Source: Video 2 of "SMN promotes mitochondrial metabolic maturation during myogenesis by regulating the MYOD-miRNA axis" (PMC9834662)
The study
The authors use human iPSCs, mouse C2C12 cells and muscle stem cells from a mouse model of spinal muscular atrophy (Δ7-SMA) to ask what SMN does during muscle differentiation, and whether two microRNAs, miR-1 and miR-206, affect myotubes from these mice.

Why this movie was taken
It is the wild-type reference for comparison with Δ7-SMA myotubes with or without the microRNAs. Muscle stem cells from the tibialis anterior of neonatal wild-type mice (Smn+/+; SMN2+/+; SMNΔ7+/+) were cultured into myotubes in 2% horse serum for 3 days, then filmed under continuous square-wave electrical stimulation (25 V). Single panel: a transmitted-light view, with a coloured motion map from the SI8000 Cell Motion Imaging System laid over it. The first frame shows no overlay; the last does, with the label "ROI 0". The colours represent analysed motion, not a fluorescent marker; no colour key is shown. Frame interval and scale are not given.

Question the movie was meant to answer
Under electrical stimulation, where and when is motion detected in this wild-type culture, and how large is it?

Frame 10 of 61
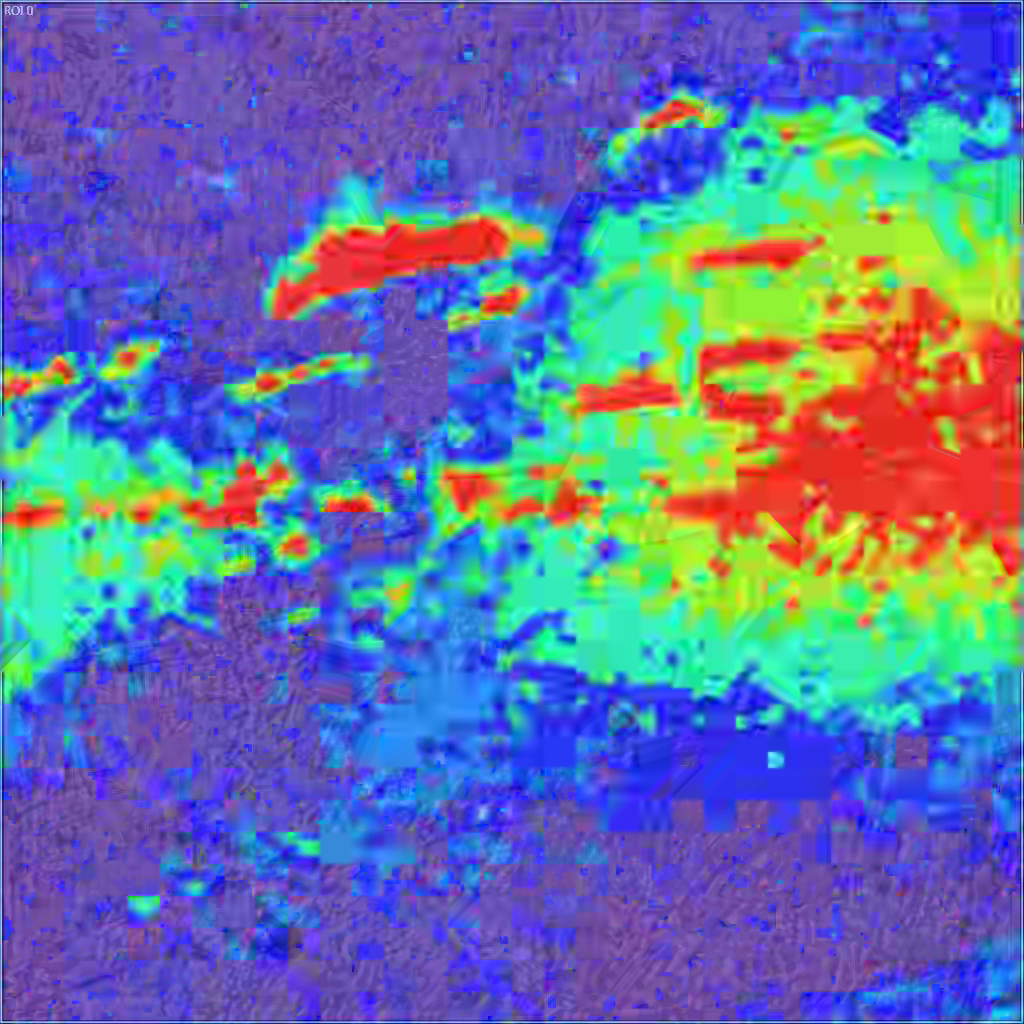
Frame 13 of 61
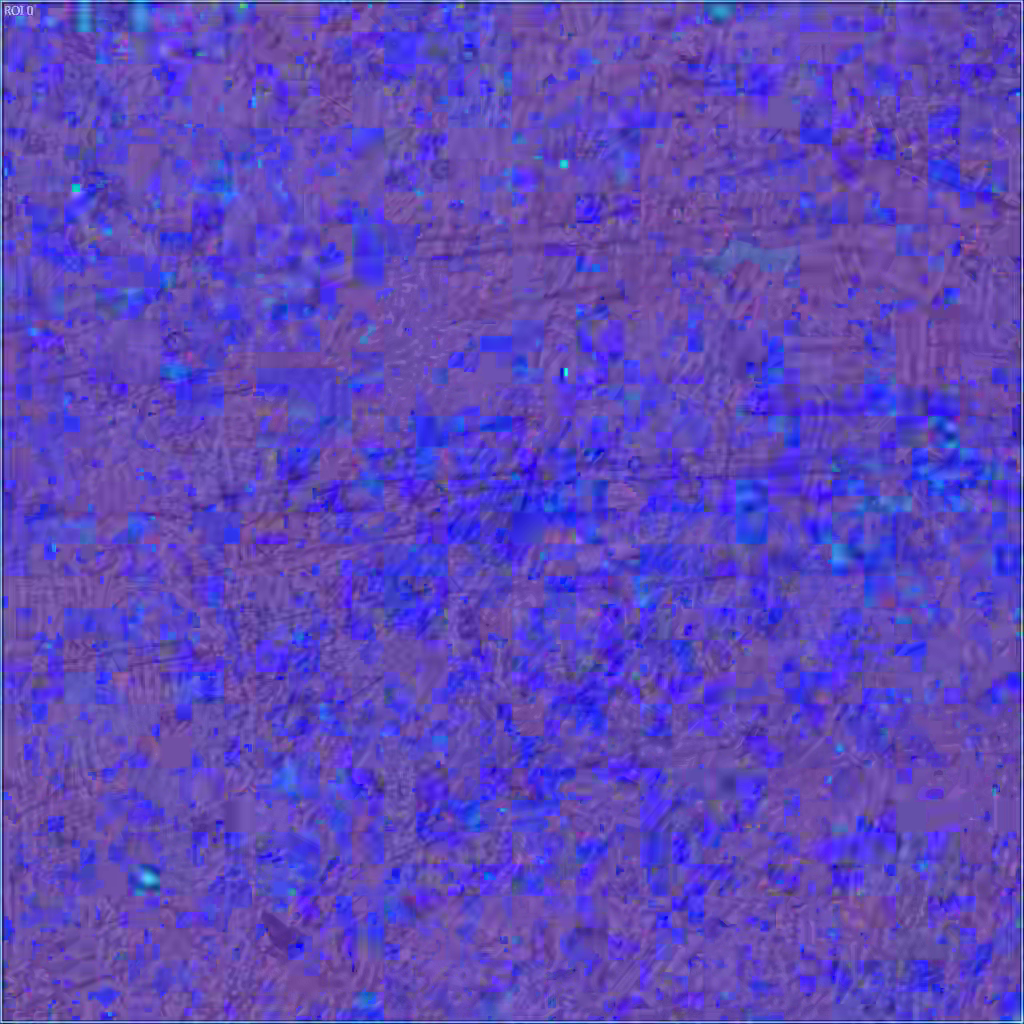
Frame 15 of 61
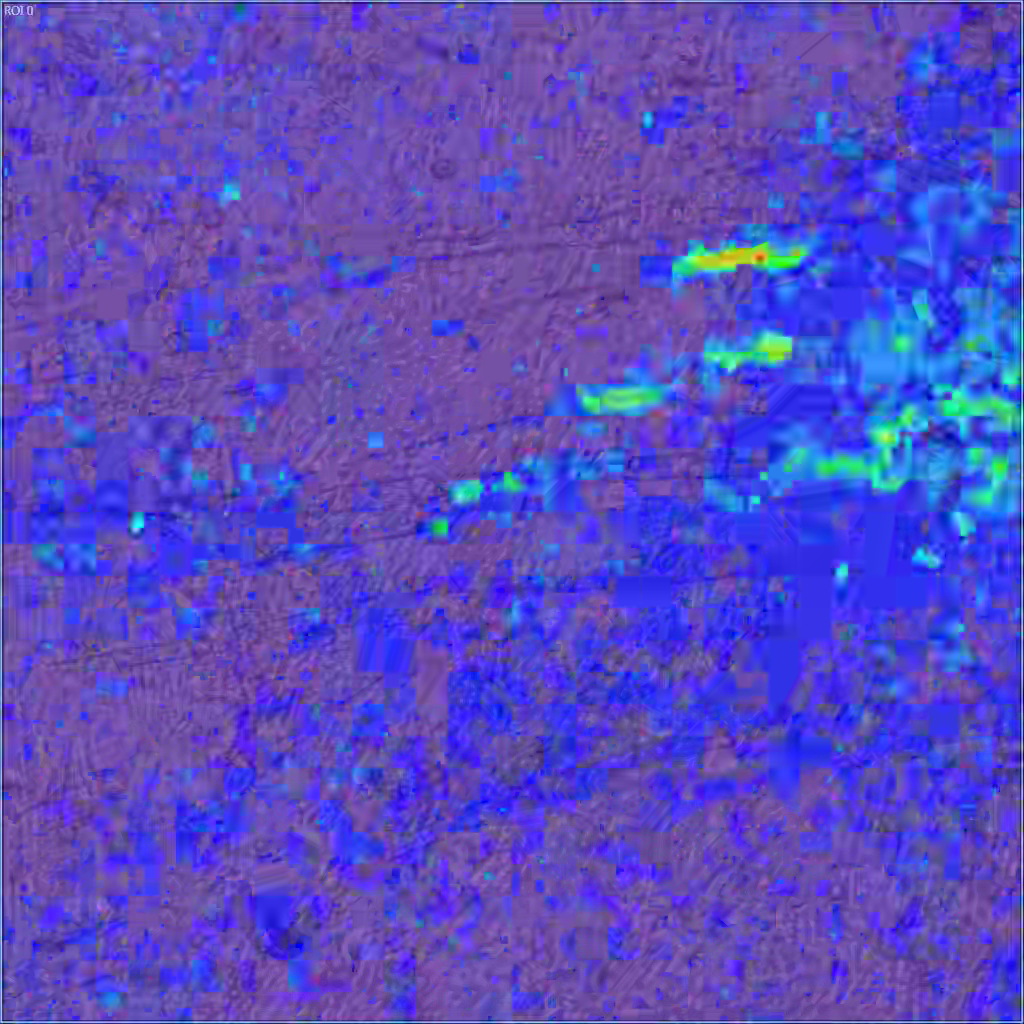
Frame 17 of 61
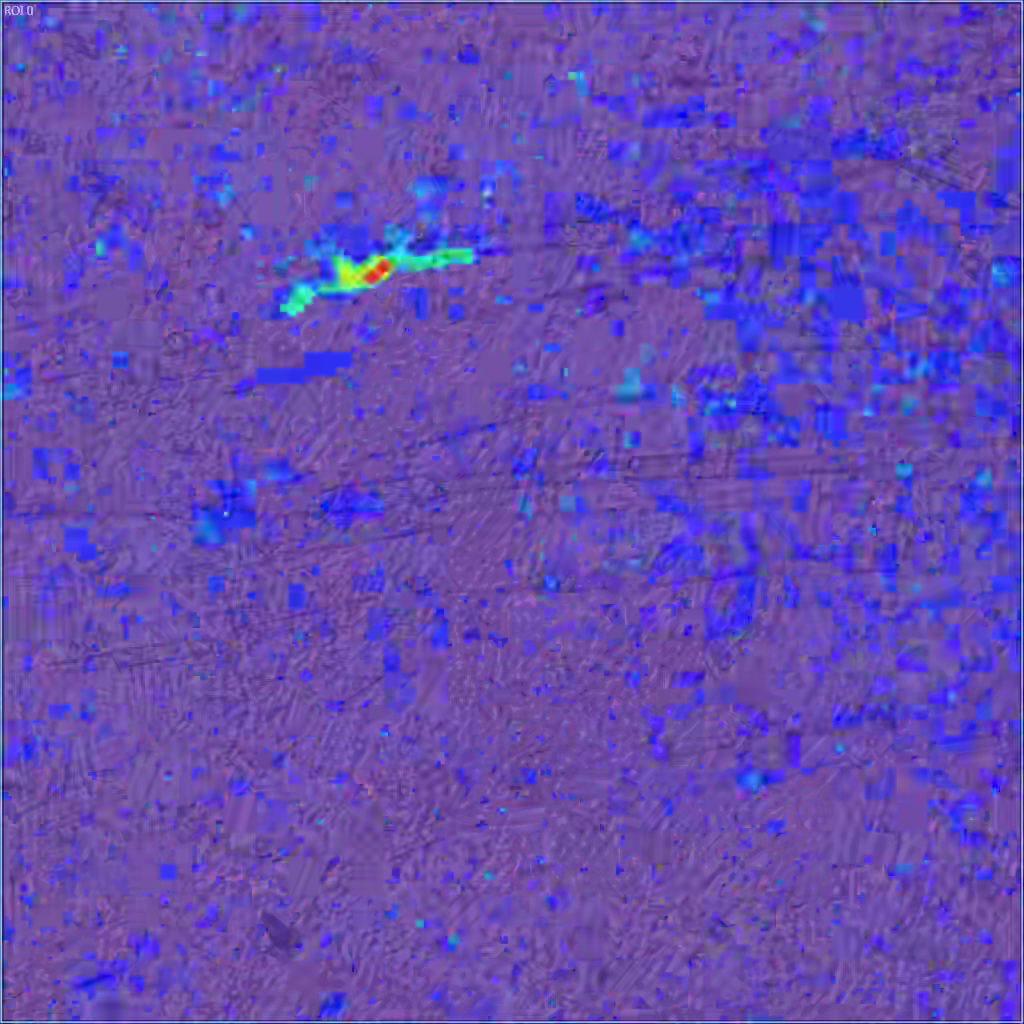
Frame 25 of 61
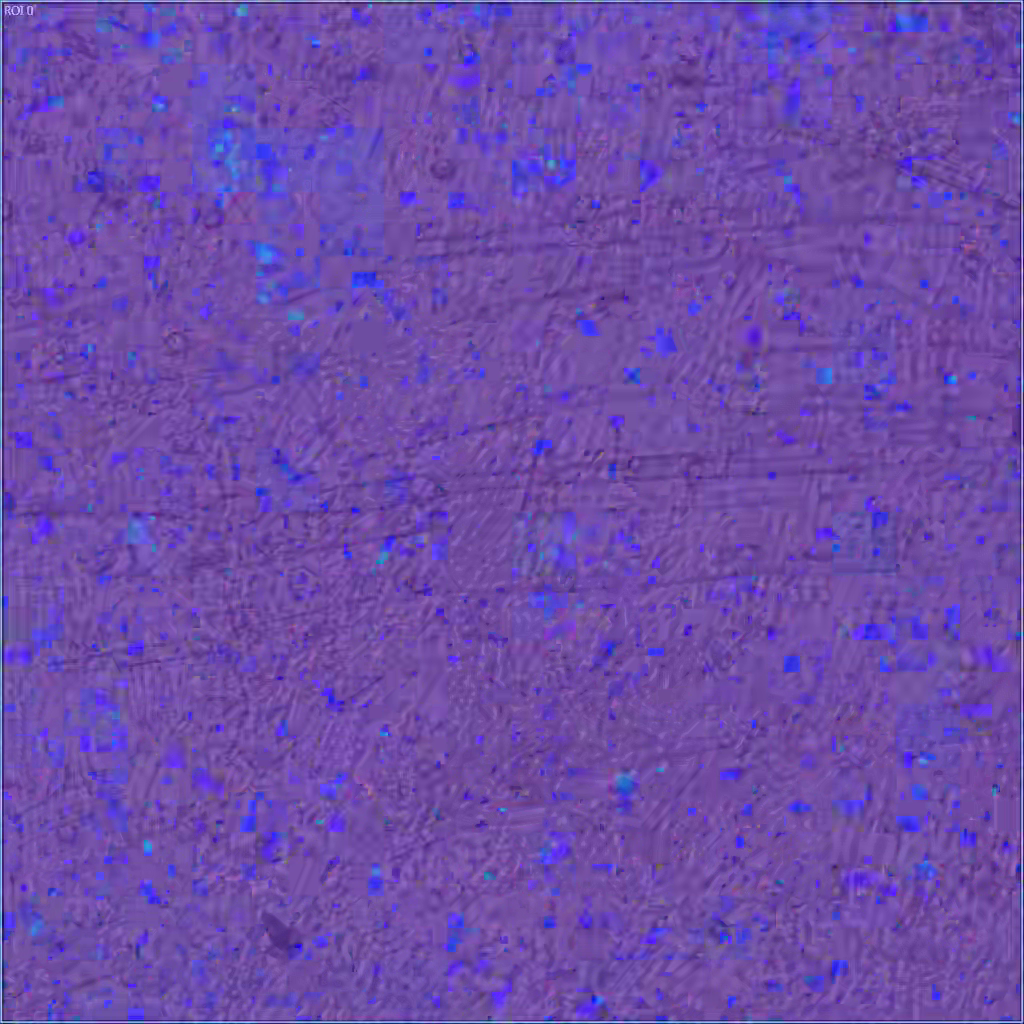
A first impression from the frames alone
Contraction is held for several frames while the motion map is nearly silent, so the second motion peak is release and not a second beat. Seen: after each of the first three onsets (frames 10, 27, 43) motion falls to near background (frames 11-13, 30, 46), then returns as bands at frames 15, 31 and 47-48. From my earlier notes on the unanalysed recording of this field: the outlying cells and opposite side stay displaced through the quiet frames and return during the second peak. Known: motion maps of this kind report speed, with separate contraction and relaxation peaks. Inference: something keeps cross-bridges holding force, such as a long stimulus phase, a rapid pulse train or slow calcium clearance. Beat counts or 'quiet' time read from the map alone would be wrong, which matters when wild-type and SMA cultures are compared.

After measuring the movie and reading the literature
Second motion flash is muscle letting go
In one electrically paced wild-type mouse muscle culture, the motion map goes mostly dark while the cells are still shortened, and in all three complete beats the later weaker flash is the cells returning rather than beating again.

Cause is untested: there is no stimulus waveform, frame interval, calcium or force record, and no independent field clearly repeats the held plateau (0 of 4). What follows concerns one wild-type culture and three complete beats.

A paced muscle cell shortens, stays short briefly and lengthens. A speed map should light up during the first and last of these and darken between. The map has strong onsets at frames 10, 27 and 43, mostly quiet frames, then weaker bands at 15-17, 31-34 and 48-50. The first reader missed a smaller pulse that breaks the quiet phase at frames 12, 28 and 45, with about 8-11% of the field cyan.

A speed map cannot say whether cells are short or long, so I measured position in Video 1, the unanalysed recording of the same field. Displacement jumps to 0.5-0.6 px, stays at 0.5-0.7 px for four to five frames, then falls over several frames. The left and right sides are drawn together and both hold, as does the outlying group. Across the late peak all 449 active block-beats move backward and none forward. Frozen pixels are a real concern in beat 1, where only 23 of 129 blocks refresh during the hold; but 170 of 172 refresh in beat 2, and every refreshed block held. The late peak is release, not a second beat. The reader's refuting result, full return before frames 15, 31 and 47, did not occur.

The middle pulse is mixed: 225 block-beats step forward and 61 backward. Late-joining myotubes, recoil or a second pulse could each give this.

Nothing special is needed to hold force. If the ~1.07 s spacing of Fig 7G applies, the hold is 0.25-0.3 s and half-relaxation comes about 0.4 s after onset (inference). Cultured embryonic rat myotubes at 1 Hz took 237 ms to peak and 234 ms more to half-relax (PMC2883552).

The paper already plots the pattern: Figs 7G and S7C show a sharp spike and a later low hump, unnamed in text or legend. Separate contraction and relaxation peaks are known with this instrument in cardiomyocytes (PMC7511828). The warning about SMA comparisons has little force, since the paper scores maximal speed.

In other fields, Videos 3 and 5 stay displaced for several frames at only 0.3-0.4 px, Video 7 shows no plateau and Video 4's map is unreadable in phases. No wild-type versus SMA difference in hold can be claimed. The result is real and corrects a naive reading of the map, but it is ordinary.

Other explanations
1. Late peak is a second beat. Against: displaced beforehand; 0 of 449 block-beats move forward. No calcium record. ~3%.
2. Pulse doublet or train, causing the middle pulse and the hold. For: middle pulse in 3 of 3 beats, mean step forward (+.11, +.08, +.06 px). Against: only 225 of 449 blocks go forward and 61 go backward, as recoil, ringing or late-joining myotubes would give; pulse timing not reported. ~20%.
3. One long stimulus phase. For: 50-ms pulses were used in a myotube calcium assay, PMC8615222. Against: no waveform here. ~10%, untestable.
4. Frozen pixels in V1. For: only 23 of 129 blocks refresh in beat 1's hold. Against: 170 of 172 and 84 of 148 refresh in beats 2 and 3, and all refreshed blocks held; the separate map is quiet in the hold and active at return. ~3%.
5. Passive surround springing back late. Against: outlying myotube group itself holds 1.1-1.3 px and returns. Not separable from muscle everywhere. ~5%.

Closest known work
Nearest: PMC7511828 (opened). Same SI8000 system, human iPSC cardiomyocyte sheets: contraction speed peak, then fast and slow relaxation peaks, with the contraction-relaxation interval measured. Same reading of a speed trace. Left as new: only that it is shown by position in one wild-type skeletal myotube field.
PMC2883552 (opened): rat myotubes on cantilevers at 1 Hz, 236.8 ms to peak, 233.6 ms to half-relaxation. Same slow time course; force, not a map.
PMC10427763 (opened): displacement of cultured myotubes split into acceleration and relaxation; notes slower embryonic myosin kinetics.
PMC8615222 (opened): SI8000 contraction velocity in Duchenne myotubes; passages read do not discuss holds.
PMC7206821 (search result only): SMN loss alters SERCA2 and calcium in cardiomyocytes; a lead, not tested here.

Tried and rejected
First fine optical-flow script gave no output; rerun coarser, then fine. The 2.8-px right-side overshoot at V1 frame 11 is not interpreted: it shrinks to 0.82 px mean at finer scale and may be compression or flow error, though real recoil is possible. Displacement from the first rest grows from 0.02 to ~0.24 px p95, treated as drift, compression or incomplete return and removed by a rest reference per beat. Frame-difference peaks every 5 frames in V3 look like key-frame refresh. WT-versus-SMA hold comparison abandoned: SMA shifts of 0.3-0.4 px are too near noise. My first statement that the middle step is simply forward was narrowed after the block count came out mixed.

